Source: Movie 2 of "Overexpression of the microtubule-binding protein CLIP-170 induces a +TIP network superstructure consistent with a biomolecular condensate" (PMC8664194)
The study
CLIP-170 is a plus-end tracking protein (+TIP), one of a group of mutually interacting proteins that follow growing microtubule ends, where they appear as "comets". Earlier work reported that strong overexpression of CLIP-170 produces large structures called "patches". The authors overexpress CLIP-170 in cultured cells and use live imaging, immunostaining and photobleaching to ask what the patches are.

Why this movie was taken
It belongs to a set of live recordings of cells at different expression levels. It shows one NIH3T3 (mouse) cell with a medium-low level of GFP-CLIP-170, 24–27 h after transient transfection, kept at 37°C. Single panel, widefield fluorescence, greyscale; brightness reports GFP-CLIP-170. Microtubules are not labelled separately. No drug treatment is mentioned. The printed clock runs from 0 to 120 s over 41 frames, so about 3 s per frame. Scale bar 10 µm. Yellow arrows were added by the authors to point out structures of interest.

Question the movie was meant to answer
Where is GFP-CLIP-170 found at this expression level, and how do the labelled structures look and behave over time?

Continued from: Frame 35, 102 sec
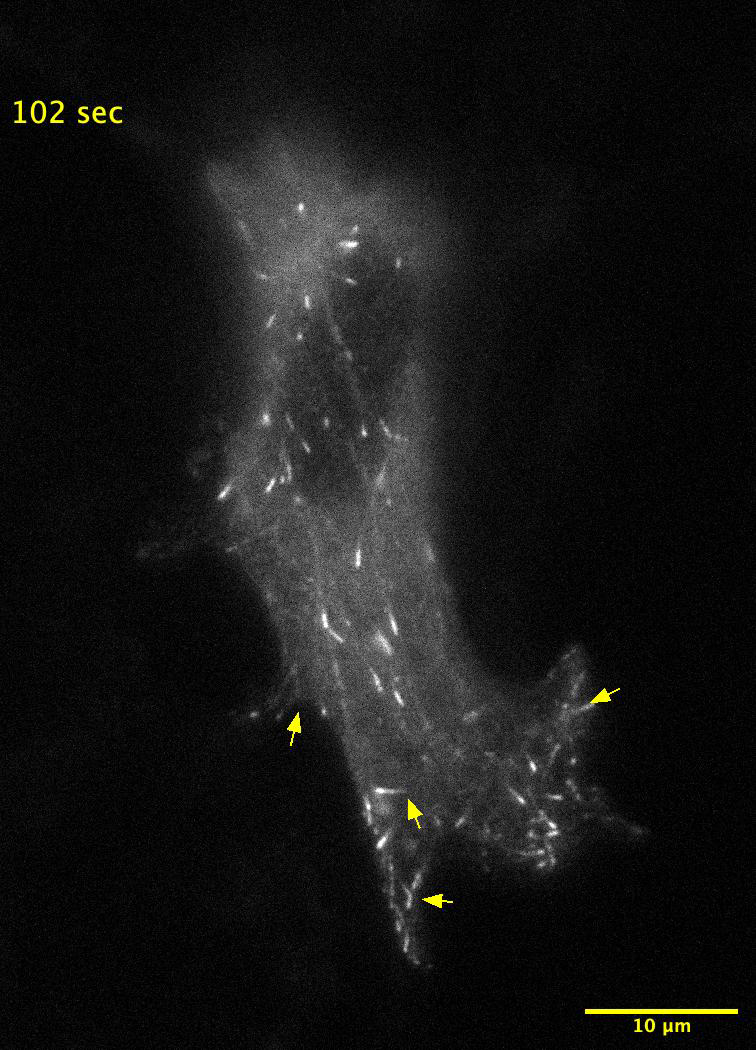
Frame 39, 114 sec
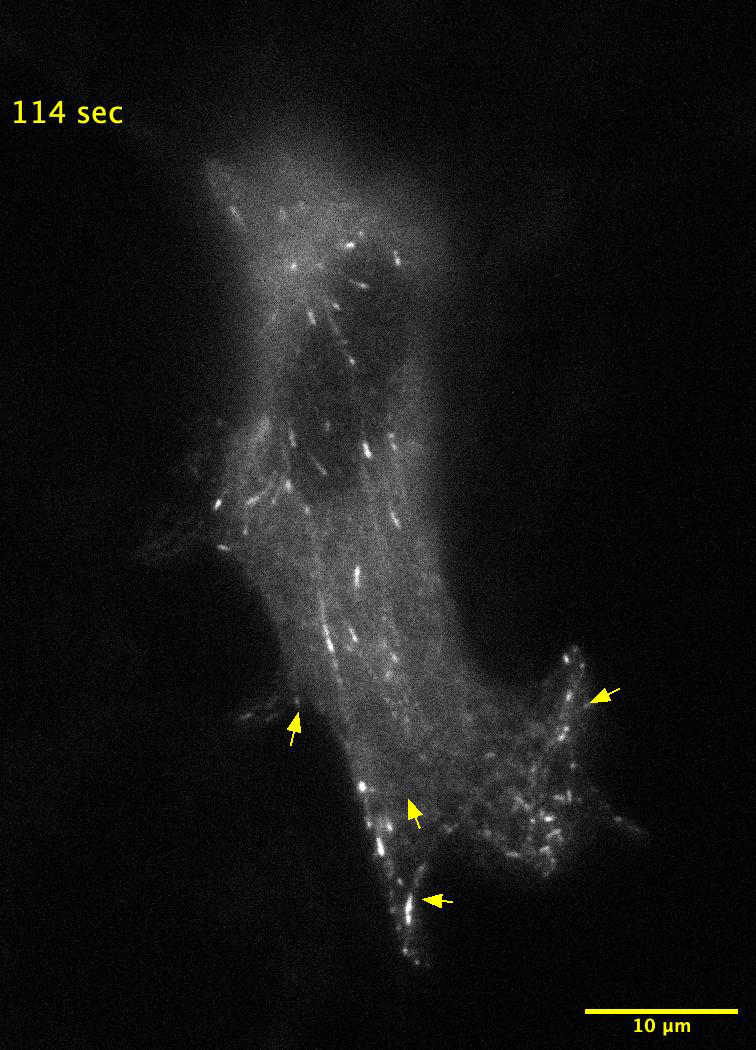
Comets arriving at the edge shorten into compact spots, which suggests that microtubule growth is slowing there. Beside the middle arrow, the transverse end grows about 1 µm and reaches the margin by 108 s, then stops. Its trail disappears by 114 s, leaving one bright spot. CLIP-170 released from the aging lattice while the tip keeps its binding sites would explain this; the brightening could also come from overlap with signal along the margin. A dot formed this way from a comet need not be a protein assembly.

On the flank, a comet nearing the edge advances at only about 0.08 µm/s and shortens similarly. At the lower arrow, a forked signal becomes a single bright segment by 105–108 s, probably overlapping ends.

In the cell body, comets still grow at about 0.1–0.13 µm/s, one along a faintly labelled line. Those heading for the broad protrusion stretch and fade into speckles, while dots replace many dashes there. Slowed growth fits, though a local focus change could contribute.

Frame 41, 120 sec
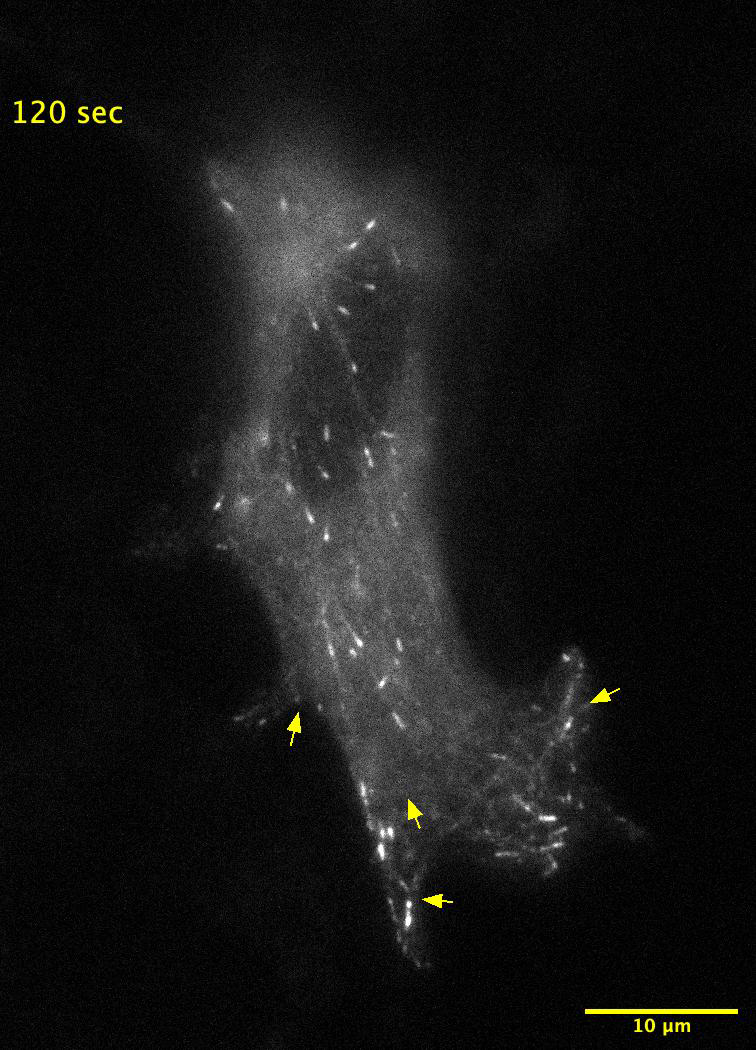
Microtubules are still growing outward at the last frame, and GFP-CLIP-170 still tracks their tips. Around the nucleus, comets fan away from one hazy region beside it at about 0.07–0.12 µm/s, toward both cell poles, which supports an organising centre there, probably the centrosome.

In the broad protrusion, the dots give way to crossing dashes within 6 s, so my slowed-growth reading was doubtful: a local focal shift fits better, since labels near the nucleus sharpen over the same interval while a bright comet in the cell body and the lines on the flank blur. Resumed growth could contribute.

Beside the middle arrow, the arrested margin spot stretches along the edge and dims, as if that end were turning or losing binding sites. The segment at the lower arrow resolves into two spots, favouring overlapping ends.

Over 120 s, no structure here has clearly behaved as a lasting patch. At this medium-low level, CLIP-170 remains mainly a tip tracker with weak lattice binding, though small assemblies cannot be excluded without a microtubule label.

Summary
Microtubules in this cell keep polymerising at their plus ends, and GFP-CLIP-170 binds each growing tip and leaves most of the older lattice within seconds. From other work, CAP-Gly contacts with EB1 and tyrosinated tubulin explain this targeting. Comets are present from 0 s. By 12 s several have advanced along the cell's long axis at about 0.10–0.12 µm/s. Over the movie most tracked comets move at 0.05–0.12 µm/s, and a few reach about 0.2 µm/s. They fan away from a hazy region beside the nucleus, probably the centrosome.

Ends meeting the periphery slow, pause, restart or turn. Near the leftmost arrow, one turns at the corner at about 36 s and runs about 2 µm along a thin process before fading after 63 s. In the narrow protrusion, an arch present at 24–30 s fades by 36 s and its bend spot is gone by 48 s; another end reaches the margin by 108 s and shortens to a spot. In the broad protrusion, a bright core stays nearly in place for about 70 s, dims from about 54 s and loses its compact spot at 69–72 s, though bright signal returns nearby by 90 s. Faint lattice labelling and a diffuse pool remain throughout.

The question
At this medium-low level, GFP-CLIP-170 is mainly in plus-end comets, with fainter signal along some lattice and a diffuse cytosolic pool. Comets are mostly short dashes of about 0.5–2 µm that move outward, curve, merge into V's or arches, and fade, turn or shorten at the edge. I saw no large lasting patch, unlike the bright patch present at 0, 60 and 120 s in the paper's Movie 4. The movie answers the question partly: tip tracking is clear throughout, the arch (24–36 s) was transient, and one V opened again (42–54 s). A later V (87–90 s) merged into a spot that moved on for over 10 s. The compact spots are less certain, because focus changes, overlap and the missing microtubule label leave small assemblies possible. Comets in the brightest low-level cell of Movie 1, tracked in a similar way, had a median speed of 0.12 µm/s against 0.09 µm/s here, but single cells cannot tie that to expression.

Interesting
1. Bright signal lasts about 70 s in one small region of the broad protrusion and recurs there (90 and 120 s). This could be a cortical capture site, a small CLIP-170 assembly, or simply a thin, crowded area in good focus. Confidence is low. Co-imaging tubulin with cortical or adhesion markers (CLASP, paxillin) in TIRF, then depleting CLASP, would test it.

2. Successive ends follow the same route to the edge near the leftmost arrow (21–99 s). One clearly turns into the thin process (36–63 s), and a later one tilts toward it (87–99 s). An existing microtubule, an actin bundle or the shape of the cell could guide them. I am fairly sure of the shared path, unsure of its cause. Dual imaging of microtubules and actin, with mild actin disruption, could separate these.

3. Comets at the edge shorten to spots, and some faint lines outlast their tip signal (96 s). One compact margin spot later stretches and advances (93–102 s). Loss of CLIP-170 therefore need not mean shrinkage, and a dot need not be an assembly. I am moderately confident. Tubulin and EB3 co-imaging, with photobleaching of the spots, would distinguish paused ends from assemblies.

